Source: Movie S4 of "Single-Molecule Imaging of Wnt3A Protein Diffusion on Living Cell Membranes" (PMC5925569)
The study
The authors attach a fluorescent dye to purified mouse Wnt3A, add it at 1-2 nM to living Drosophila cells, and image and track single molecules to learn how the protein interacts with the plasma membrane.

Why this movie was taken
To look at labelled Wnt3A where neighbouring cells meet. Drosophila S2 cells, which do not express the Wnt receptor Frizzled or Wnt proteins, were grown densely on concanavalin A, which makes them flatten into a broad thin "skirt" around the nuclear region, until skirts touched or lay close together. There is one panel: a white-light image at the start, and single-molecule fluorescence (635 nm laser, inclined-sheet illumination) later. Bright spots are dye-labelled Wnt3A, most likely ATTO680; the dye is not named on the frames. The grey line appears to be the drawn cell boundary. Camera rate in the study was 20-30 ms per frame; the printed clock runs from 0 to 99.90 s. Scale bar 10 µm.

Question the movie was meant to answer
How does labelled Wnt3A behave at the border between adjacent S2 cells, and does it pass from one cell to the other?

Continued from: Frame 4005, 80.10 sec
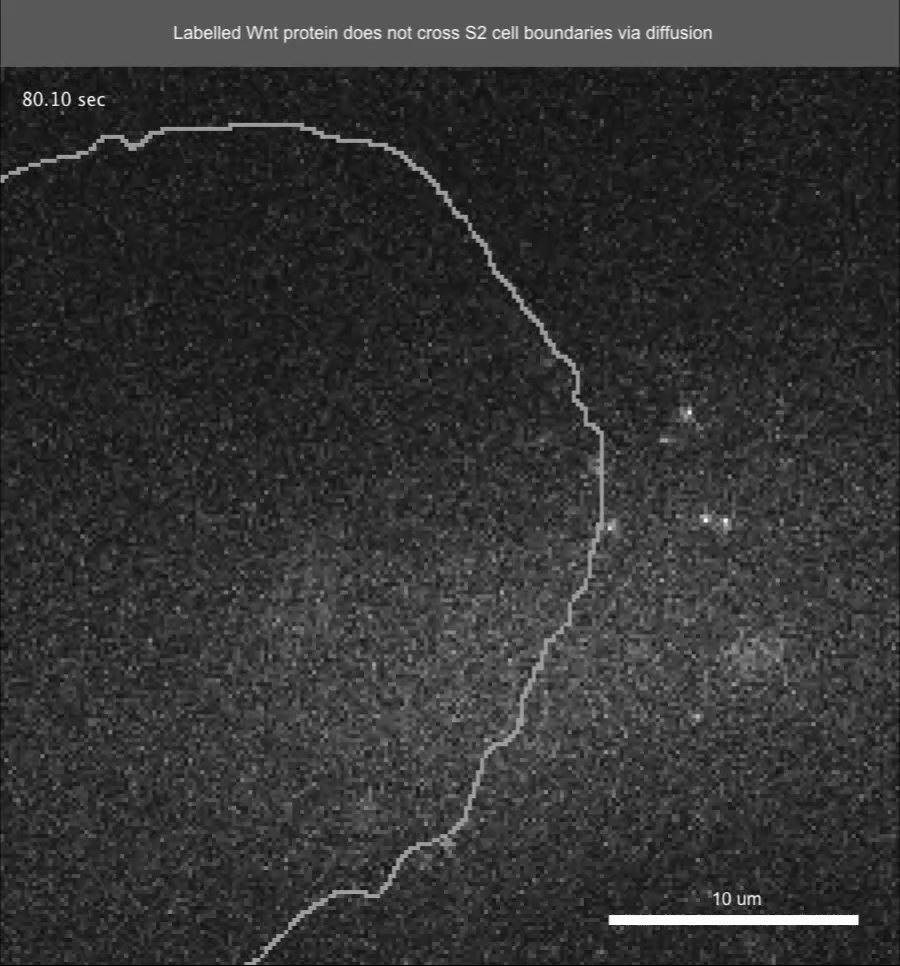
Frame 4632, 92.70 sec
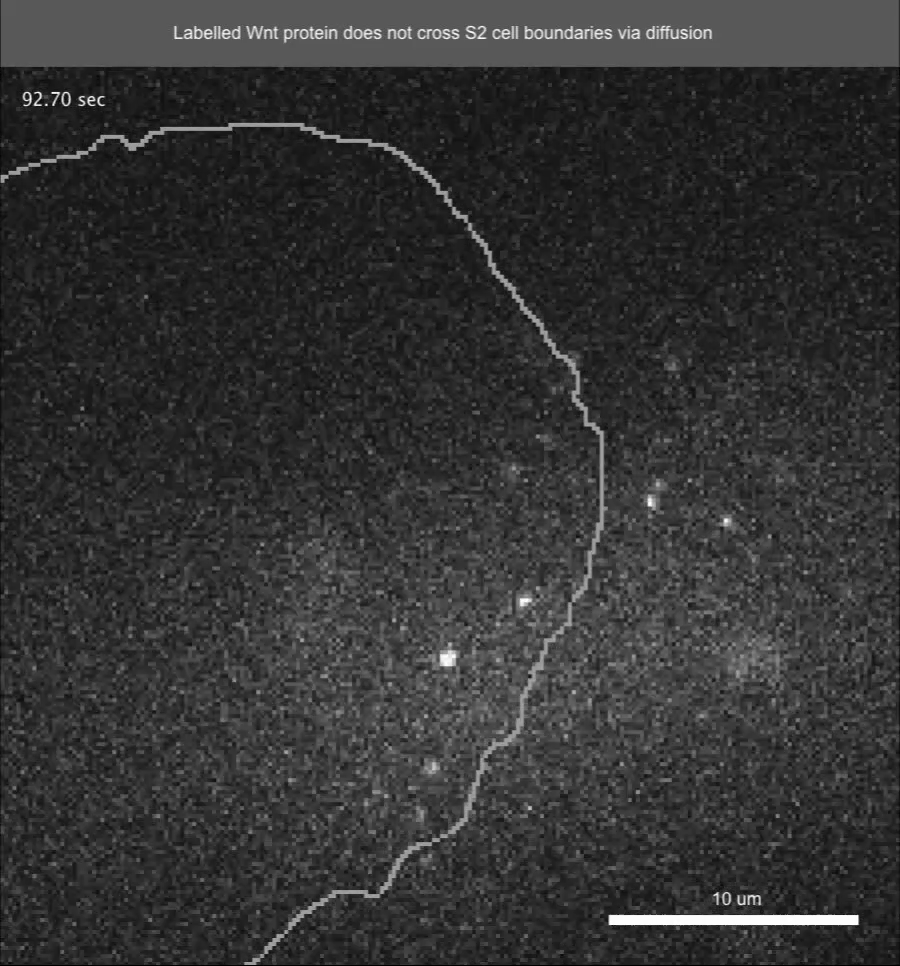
Wnt3A reloads the left skirt, reversing the imbalance seen at 80.10 s and supporting turnover rather than lasting depletion. That skirt holds almost no bright molecules until about 85 s, then about five by 90.54 s, mostly 1-4 µm inside the line. Since laser exposure steadily bleaches bound dye, recovery this late probably draws on fresh protein from the medium.

The newcomers roam but keep to their side. One wanders 0.2-1.2 µm short of the lower margin from 86.76 to 88.20 s. The left skirt's brightest spot at 92.70 s is probably one molecule followed since 89.82 s, moving about 0.6 µm per 0.18 s and staying 2-4 µm inside. Another comes within about 0.4 µm of the line after 91.26 s without a spot appearing opposite.

On the right cell, one of the paired sites empties by 82.08 s, whereas the other stays occupied almost throughout, consistent with anchoring or glass attachment. A bright right-cell spot at 90.54 s lasts a single view. The nearest left-skirt molecule, 4 µm away, is still visible then, so the right spot probably landed from the medium. Transfer remains undemonstrated.

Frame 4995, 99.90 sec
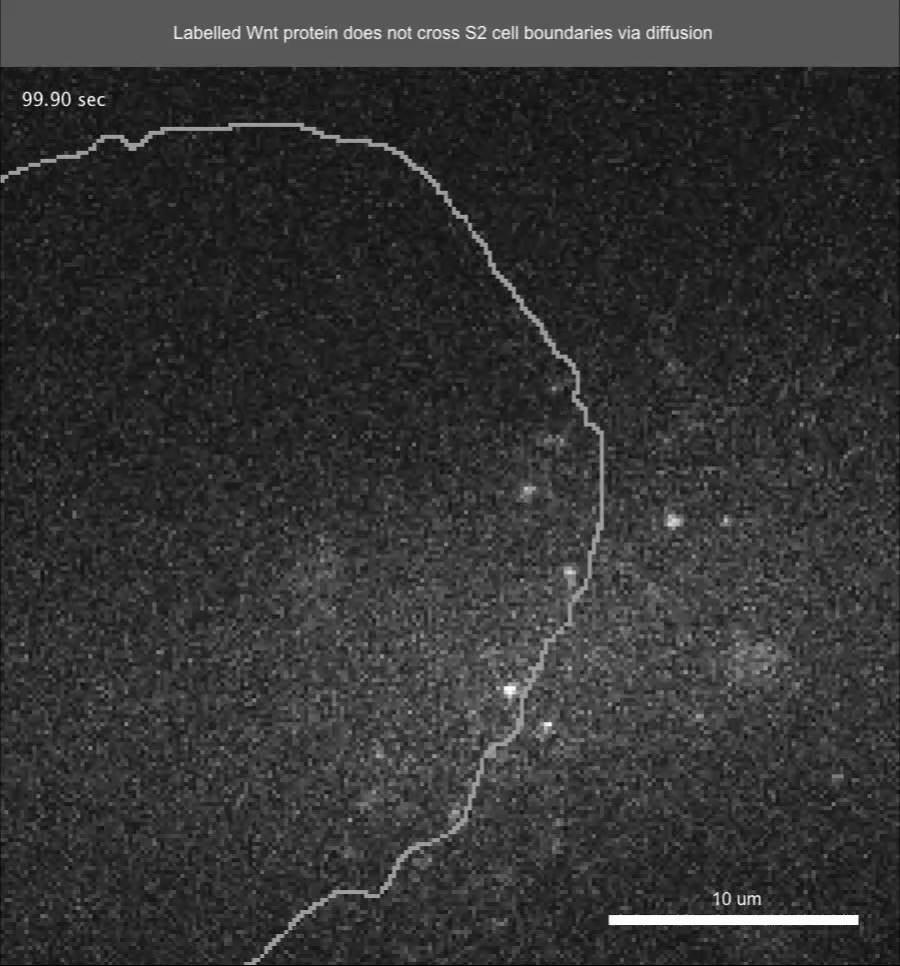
Wnt3A on the left skirt keeps diffusing while staying on its own side. Its brightest molecule moves about 0.6 µm per 0.18 s until about 94.5 s, when another comes within 2 µm and identities blur. A further molecule is followed from 96.12 to 99.90 s: it roams up to 2.9 µm inside, returns to within 0.3 µm of the line and stays near it for the last second without passing. One more sits still on the lower left edge from 94.86 to 96.12 s.

On the right cell, a bright molecule appears at 92.88 s while the bright left-skirt molecules remain visible, favouring landing from the medium; it holds its place until 94.68 s. A slower molecule wanders beside the durable site, which is still occupied.

At 99.90 s molecules flank the lower margin about 2 µm apart, so they are distinct; a right-side spot had been nearby since 99.36 s.

Followed at 0.18 s steps over 100 s, mobile molecules cross the drawn edge by more than 0.3 µm only once, and that is a dim spot beside fixed sites, probably a false link. They cross matching lines drawn 1.5-3 µm inside either cell 6-15 times. This supports the title: Wnt3A roams each membrane and the cell border stops it. Very rare handovers, and release with rebinding, are not excluded.

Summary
S2 cells hold Wnt3A on their flattened skirts without Frizzled, so other partners, perhaps heparan sulphate proteoglycans or the lipid bilayer, must retain it. Glass attachment may contribute. The white-light view (0.00 s) maps the meeting skirts; by 0.18 s Wnt3A is on both. Some molecules stay fixed, while others wander at roughly 0.7 µm²/s. One left-skirt molecule probably switches from roaming to held between 2.34 and 3.24 s.

Bright spots fall from about 19 at 0.72 s to 6 by 3.24 s, probably largely by bleaching of protein already bound, then fluctuate as losses and arrivals balance. The left skirt nearly empties from 76 to 85 s and reloads by 90.54 s, probably from the medium. Such exchange fits other work: in frog embryos most Wnt8 is bound to cell surfaces and appears to exchange with a small free pool (PMC8139832).

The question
Wnt3A roams, pauses and turns back at the border, and no molecule is convincingly followed from one cell to the other. Left-skirt molecules work along the margin at 22.1-27.7, 39.4-41.6 and 45.0-48.6 s; right-cell molecules do so at 29.2-31.1 and 59.6-65.0 s. At 0.18 s steps, mobile tracks cross matching lines 1.5-3 µm inside either cell 6-15 times, but the drawn edge once, by a dim spot beside fixed sites that is probably a false link.

Apparent crossings at 13.68, 45.54 and 50.76 s are better explained by fresh landing or arrival from the same side; the one at 0.72 s stays ambiguous because the edge is drawn too coarsely to assign it. The movie supports the title's conclusion strongly for diffusion. It cannot show whether the membranes touch, so a gap and a true contact barrier look alike, and release and rebinding remain possible.

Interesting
1. One right-cell site is lit from 0.2 to 31 s, dark for 20 s, then lit from 52.7 to 99.9 s; a left-skirt site recurs from 11.7 to 62.5 s. I am confident of the recurrence, less so of its cause: reused binding sites, blinking dyes, clusters or glass-bound Wnt3A. In the companion movie with heat-inactivated Wnt3A, nearly all the brighter spots stay fixed, so a fixed spot need not be native binding, whereas roaming seems to need folded protein. Heparinase, cell-free concanavalin A glass and washing out free Wnt3A could separate these.

2. Some molecules linger within 1 µm of the margin for 2-5 s, and one deeper in the right cell stays within about 0.5 µm for 7 s (50.6-57.4 s) while still moving. A reflecting edge explains the first in part; corrals could explain the second. The glypican GPC3 on liver cancer cells likewise mixes confined and free motion (PMC13419504, a preprint). My confidence is moderate for the confinement, low for its cause. Latrunculin or heparinase with a membrane marker would test it.

3. A diffuse patch beside the right cell's thick body persists but loses over a third of its signal by 18 s, with a fainter one near the left cell's. Similar patches occur with heat-inactivated Wnt3A, so the cells' own fluorescence or nonspecific uptake is more likely than native Wnt3A cargo. Unlabelled controls, endocytosis inhibitors and focal sections would help.

